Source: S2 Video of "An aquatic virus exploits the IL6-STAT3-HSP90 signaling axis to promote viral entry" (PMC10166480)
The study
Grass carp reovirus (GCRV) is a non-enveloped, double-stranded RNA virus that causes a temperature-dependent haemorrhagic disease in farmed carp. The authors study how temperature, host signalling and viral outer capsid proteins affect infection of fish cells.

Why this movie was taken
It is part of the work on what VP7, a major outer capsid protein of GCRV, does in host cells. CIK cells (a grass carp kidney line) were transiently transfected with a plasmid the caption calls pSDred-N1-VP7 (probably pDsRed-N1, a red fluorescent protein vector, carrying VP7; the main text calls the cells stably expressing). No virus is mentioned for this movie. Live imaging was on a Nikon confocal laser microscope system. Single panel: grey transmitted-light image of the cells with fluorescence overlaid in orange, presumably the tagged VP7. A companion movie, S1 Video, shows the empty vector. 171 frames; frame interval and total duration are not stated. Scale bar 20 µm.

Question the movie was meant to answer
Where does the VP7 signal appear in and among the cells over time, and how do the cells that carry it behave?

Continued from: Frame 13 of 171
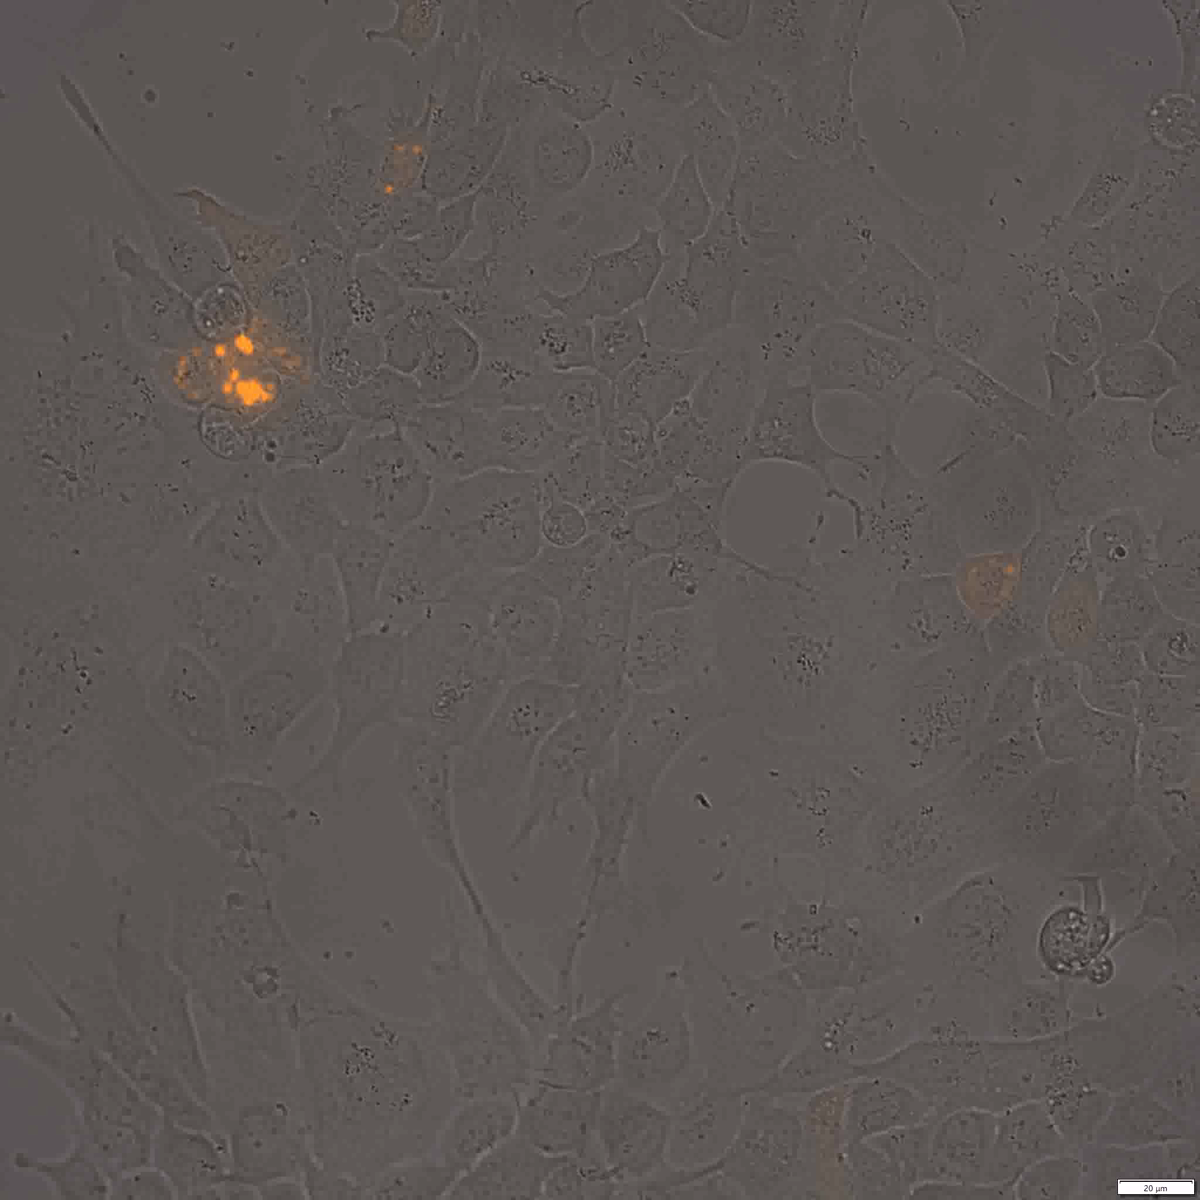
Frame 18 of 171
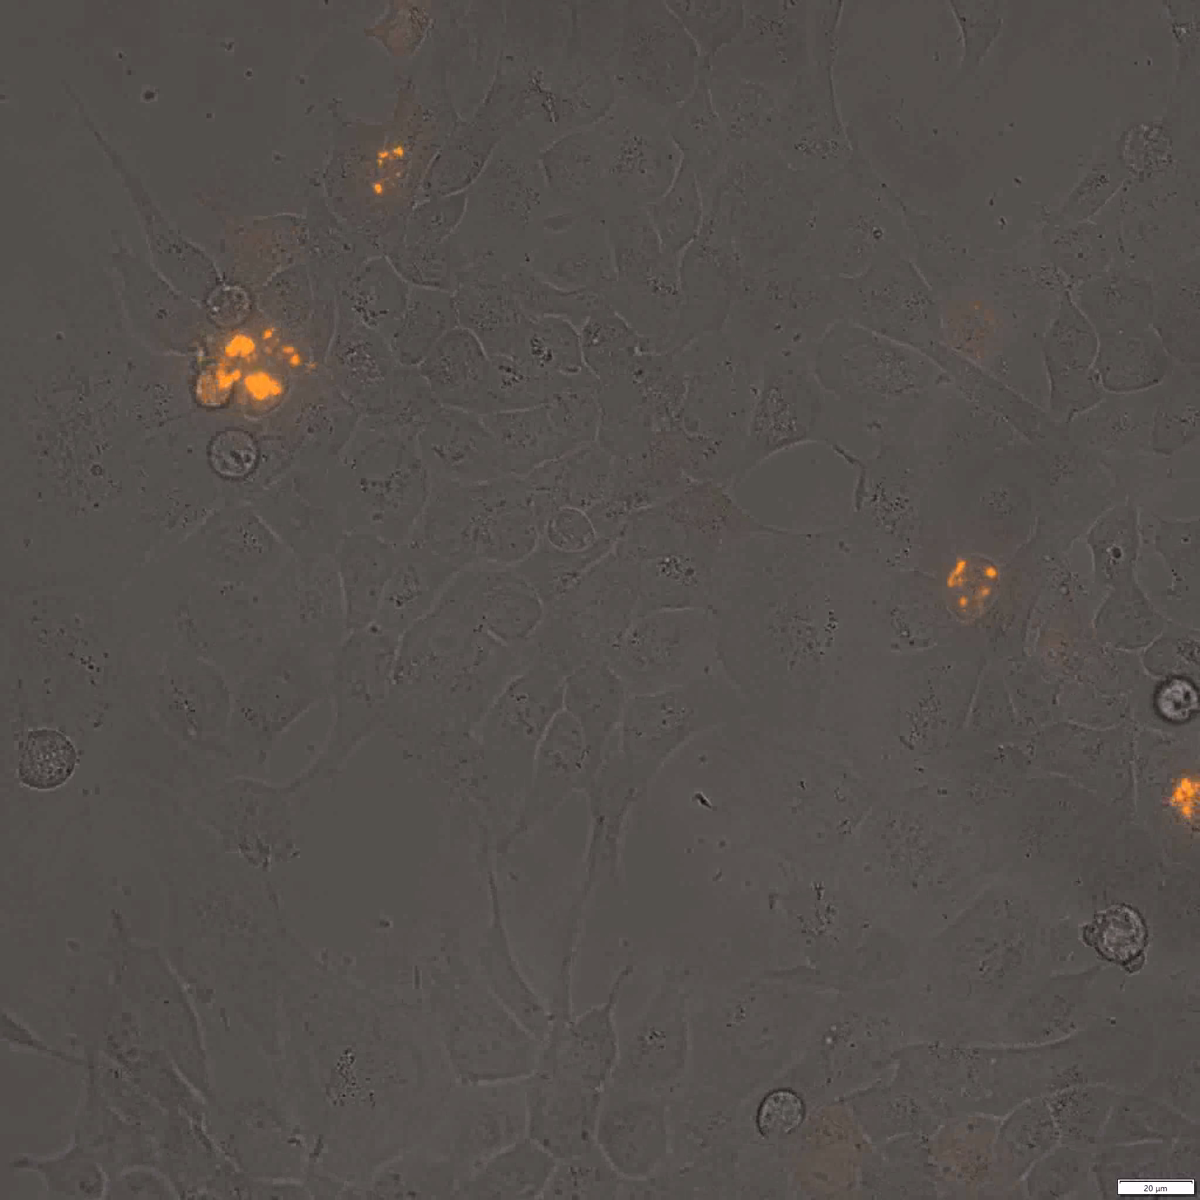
VP7 is shifting from a diffuse pool into granules, most clearly in the expressing cell far across the sheet. One marginal granule there becomes several over successive frames. The haze between them falls to roughly half, while the whole cell's signal rises more than twofold. Recruitment from the diffuse pool and continued production (or maturation of the fluorescent tag) therefore probably act together. Its hazy neighbour has dimmed without forming granules, so this step is not universal. Weak haze has appeared in a few more cells. A cell bearing bright granules has also come into view at the same edge spot where a hazy, patchy cell slid out earlier; it is probably that cell returning, with its VP7 condensed meanwhile.

A VP7-bearing cell in the main group has now rounded into a small, sharply outlined body, the first clear case among labelled cells. This could be early VP7 toxicity, but several unlabelled cells also round in this interval, including the one beside this group, which has moved slightly away. Turnover or imaging stress therefore remains possible. The other granule-bearing cells persist.

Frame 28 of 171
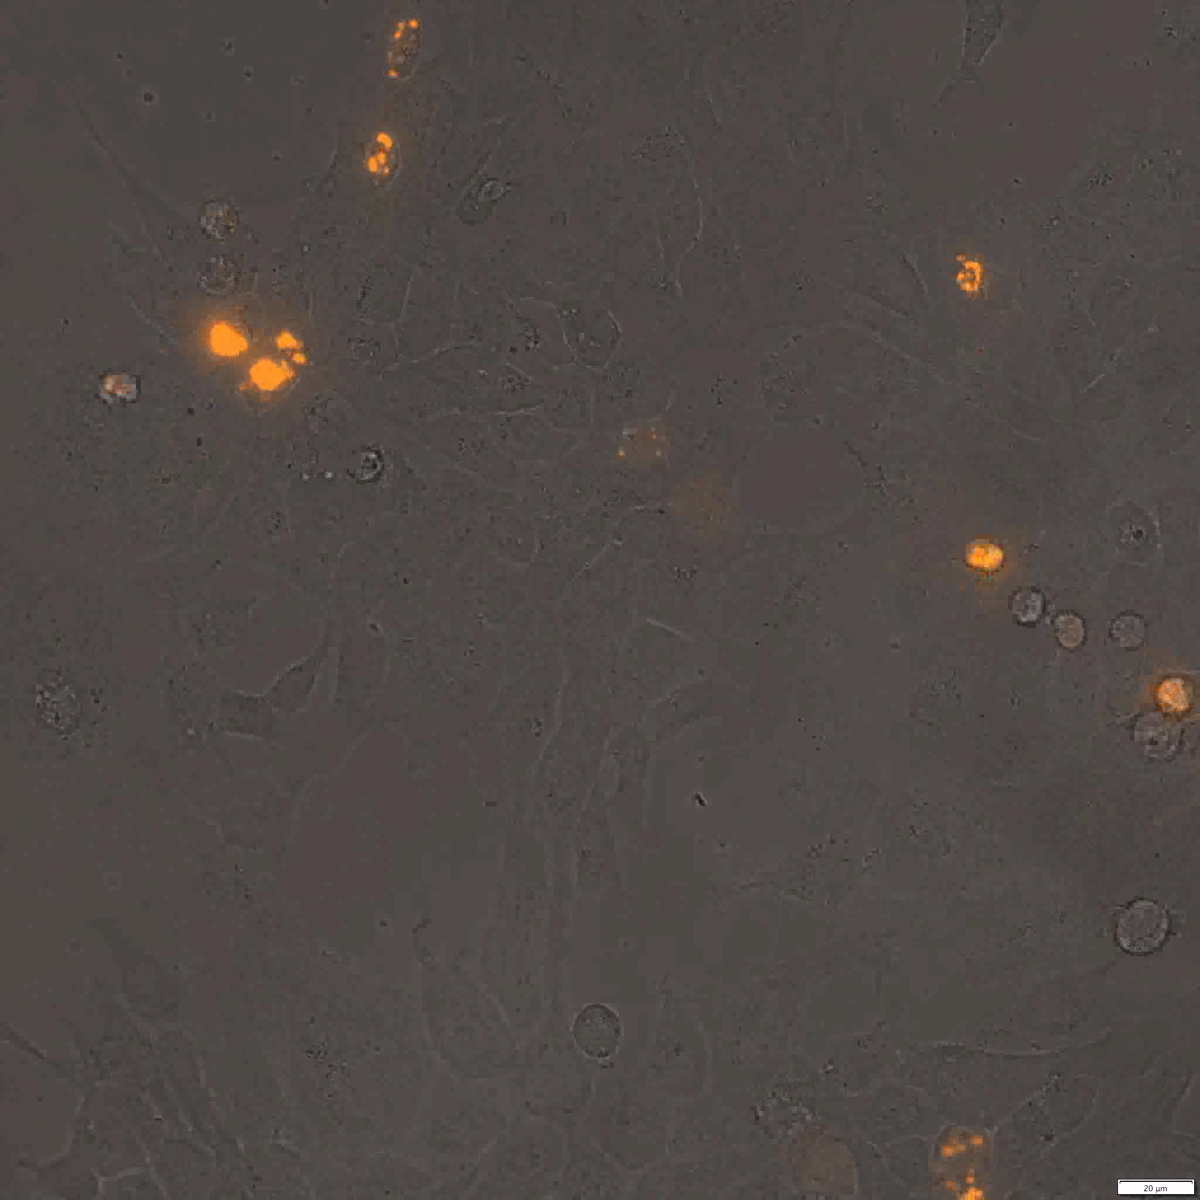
VP7-bearing cells are now rounding one after another, so accumulation and cell decline begin to coincide. The distant granule-bearing cell contracts first: its granules are drawn together as it shrinks, leaving a small, bright, round body. Some of this brightening is therefore probably concentration of existing VP7. The cell that entered from outside also becomes round, and the labelled cell that had rounded in the main group detaches and drifts away. The distant cell's hazy neighbour rounds without granules, so visible granules are not required.

Meanwhile, haze gives way to granules in several other cells. One high in the sheet first forms a marginal arc, then a compact cluster as it contracts. The main group's granules merge or pack into a few large masses, although a shift in overall background makes brightness a poor measure of new synthesis.

Loss of adhesion and cytoskeletal collapse, perhaps during death, would explain the shrinkage. Several unlabelled cells round too, so VP7 toxicity is more plausible than before, but transfection or imaging stress remains possible.

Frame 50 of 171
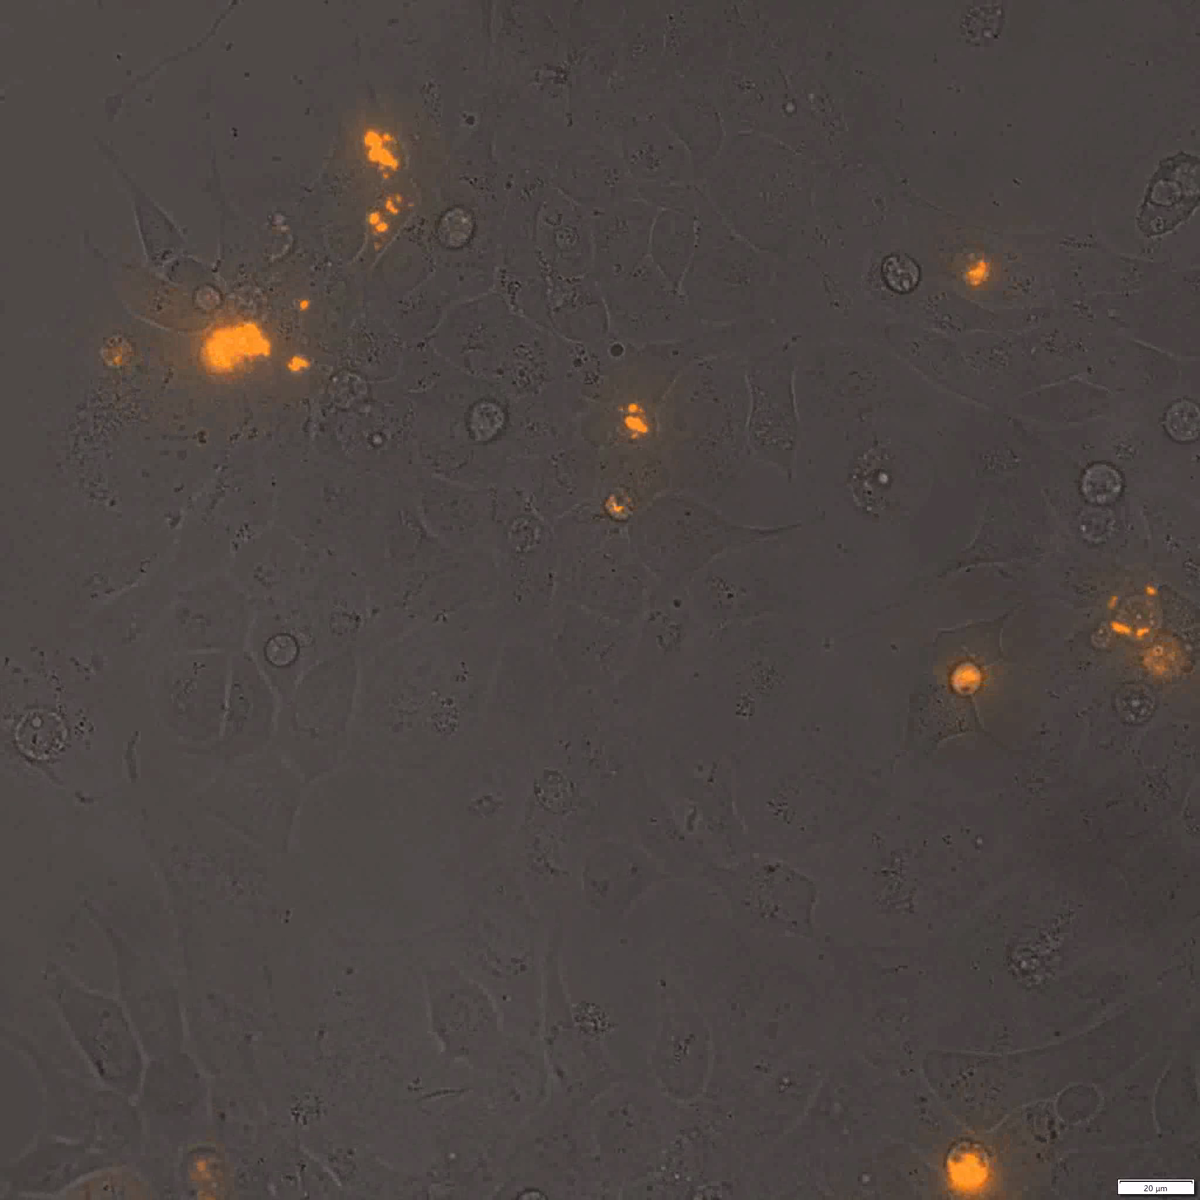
VP7 continues to pass from diffuse protein to granules, and in two cells rounding clearly follows. In the mid-sheet pair, one cell replaces faint specks with bright granules that later gather into a few bodies. Its hazy neighbour forms granules, then shrinks into a small rounded body. A cell near the bottom edge keeps separate granules for most of the interval, packs them together, then rounds abruptly around one bright mass, so packing can begin before rounding is complete. A cluster high on the far side also tightens, but there the cell seems to have shrunk to a small body trailing a thin fibre.

In the main group, two large masses touch, part and touch again several times, so these are separate cells meeting rather than fusing, although they end the interval pressed together.

A labelled round cell near the far edge becomes dimmer and crumbly, perhaps losing protein as it dies. The clearest death is unlabelled: the once-lobed cell, now a smooth sphere, swells from about 15 to 18 µm and by the next frame is only a granular patch, as expected when volume control fails and the membrane ruptures. VP7 toxicity is still plausible but unproven.

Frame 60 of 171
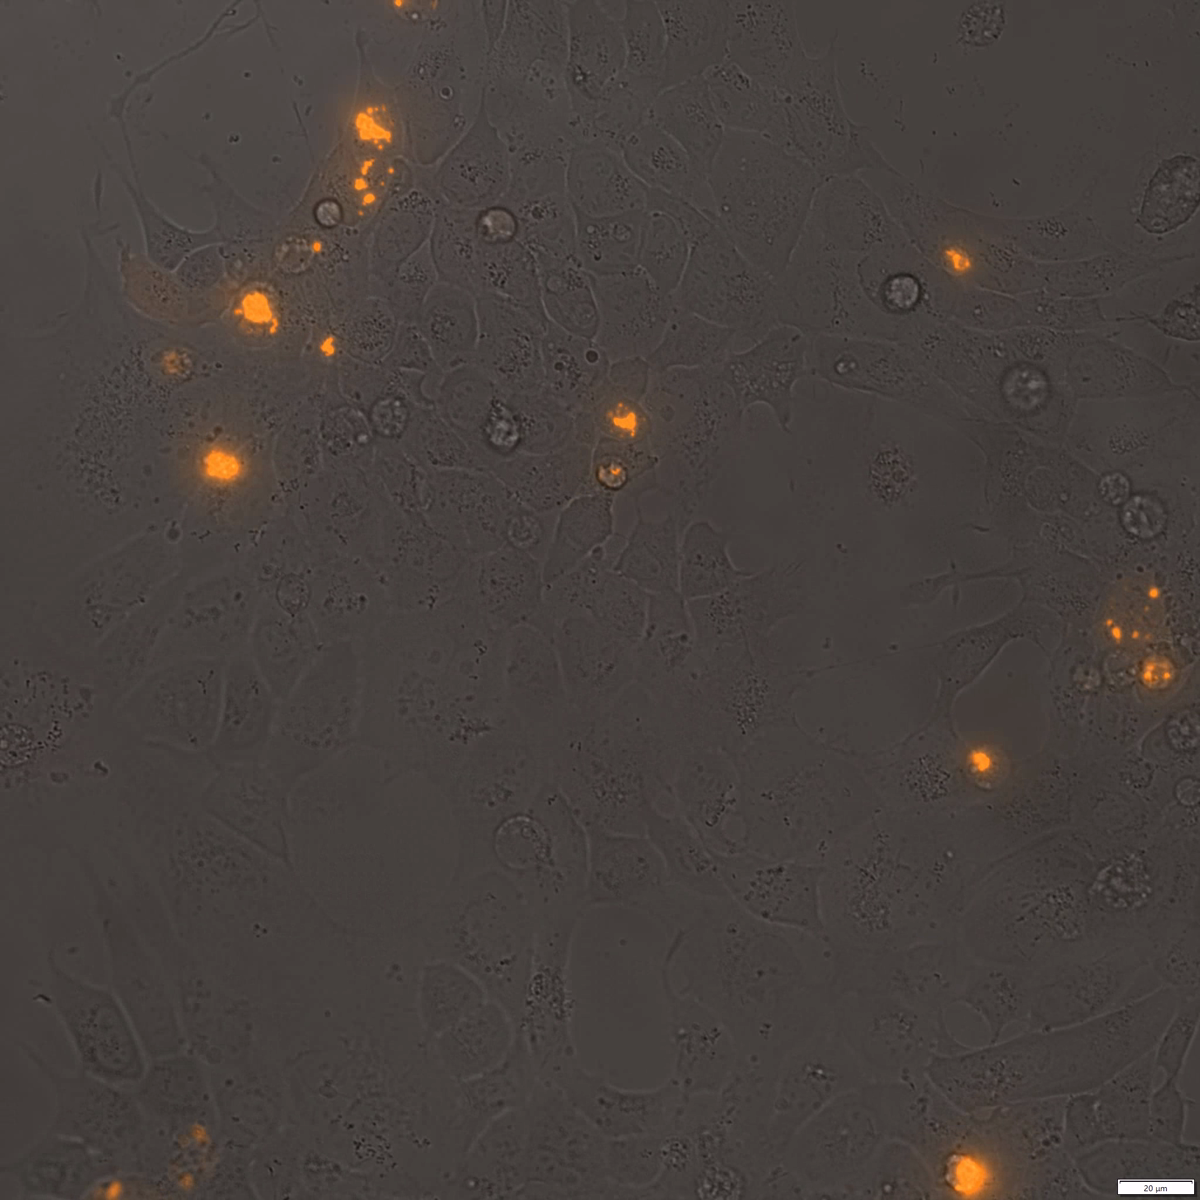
A VP7-laden cell is now losing its place in the main group. The two large masses that were pressed together part once more, and this time stay apart, which confirms touching or overlapping cells, not a fused one. The departing cell is round and ends about 30 µm away across the sheet, after small back-and-forth shifts, while the other mass stays with its neighbours. Detachment after adhesion fails is likely. However, nearby round cells move differently, so a single current does not explain the path; crowding or residual motility could contribute.

VP7 travels with the cell as one compact mass, and no visible transfer to the cells it passes occurs. A labelled cell on the far side also shifts with its cargo. Near the lower corner, haze gives way to separate granules, repeating the earlier sequence. At the sheet's edge beside the main group, a spread cell becomes clearly hazy, another case of later expression.

Several granule-bearing cells persist, and an unlabelled round cell becomes irregular and blebbed, probably dying. Decline therefore still occurs without detectable VP7.

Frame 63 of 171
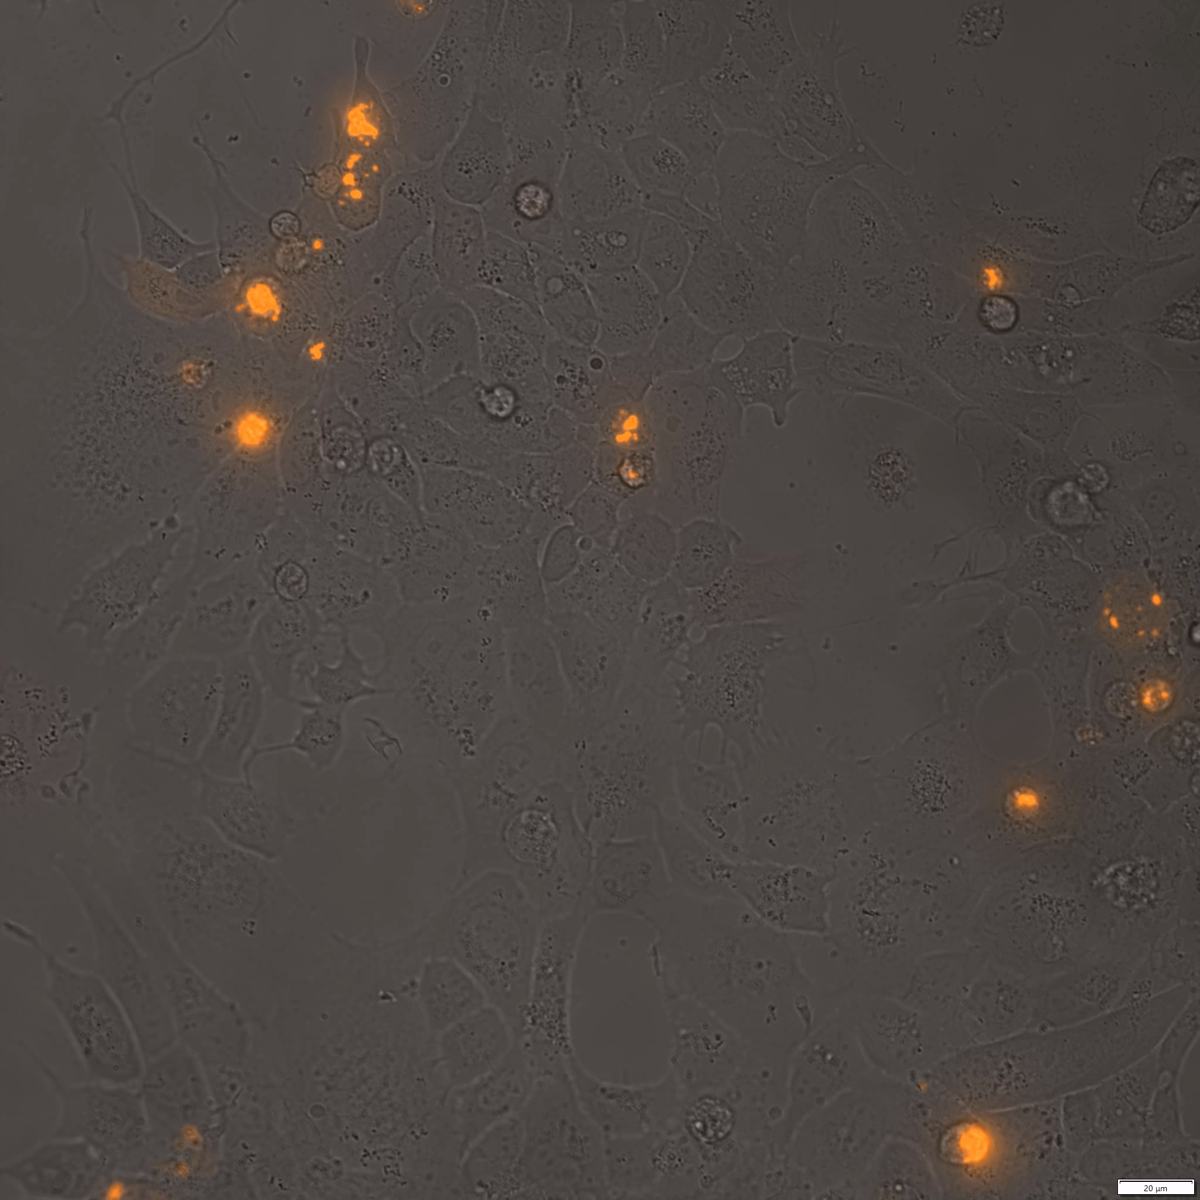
VP7 masses are proving to be packed clusters, at least in one cell. In the mid-sheet pair, the irregular mass in the upper cell opens into several rounded granules, while its small, round partner keeps a few specks. The earlier packing was therefore reversible and did not require fusion. Membrane-bound vesicles or solid aggregates that touch without merging would both fit, although cell rotation or a focus change could also help resolve them.

The round cell that had left the main group first drifts a little farther, then turns back by roughly 13 µm, carrying its VP7 as one mass. This weakens my inference that it had simply detached: residual adhesion, motility or pushing by neighbours could reverse its path, as could fluid movement. A VP7-bearing cell beside the lower gap also moves about 15 µm, but an unlabelled round cell travels farther, so displacement is not specific to VP7.

Mid-sheet, two unlabelled cells now show compact bodies with thin processes, probably from retraction. The other granule-bearing cells persist.

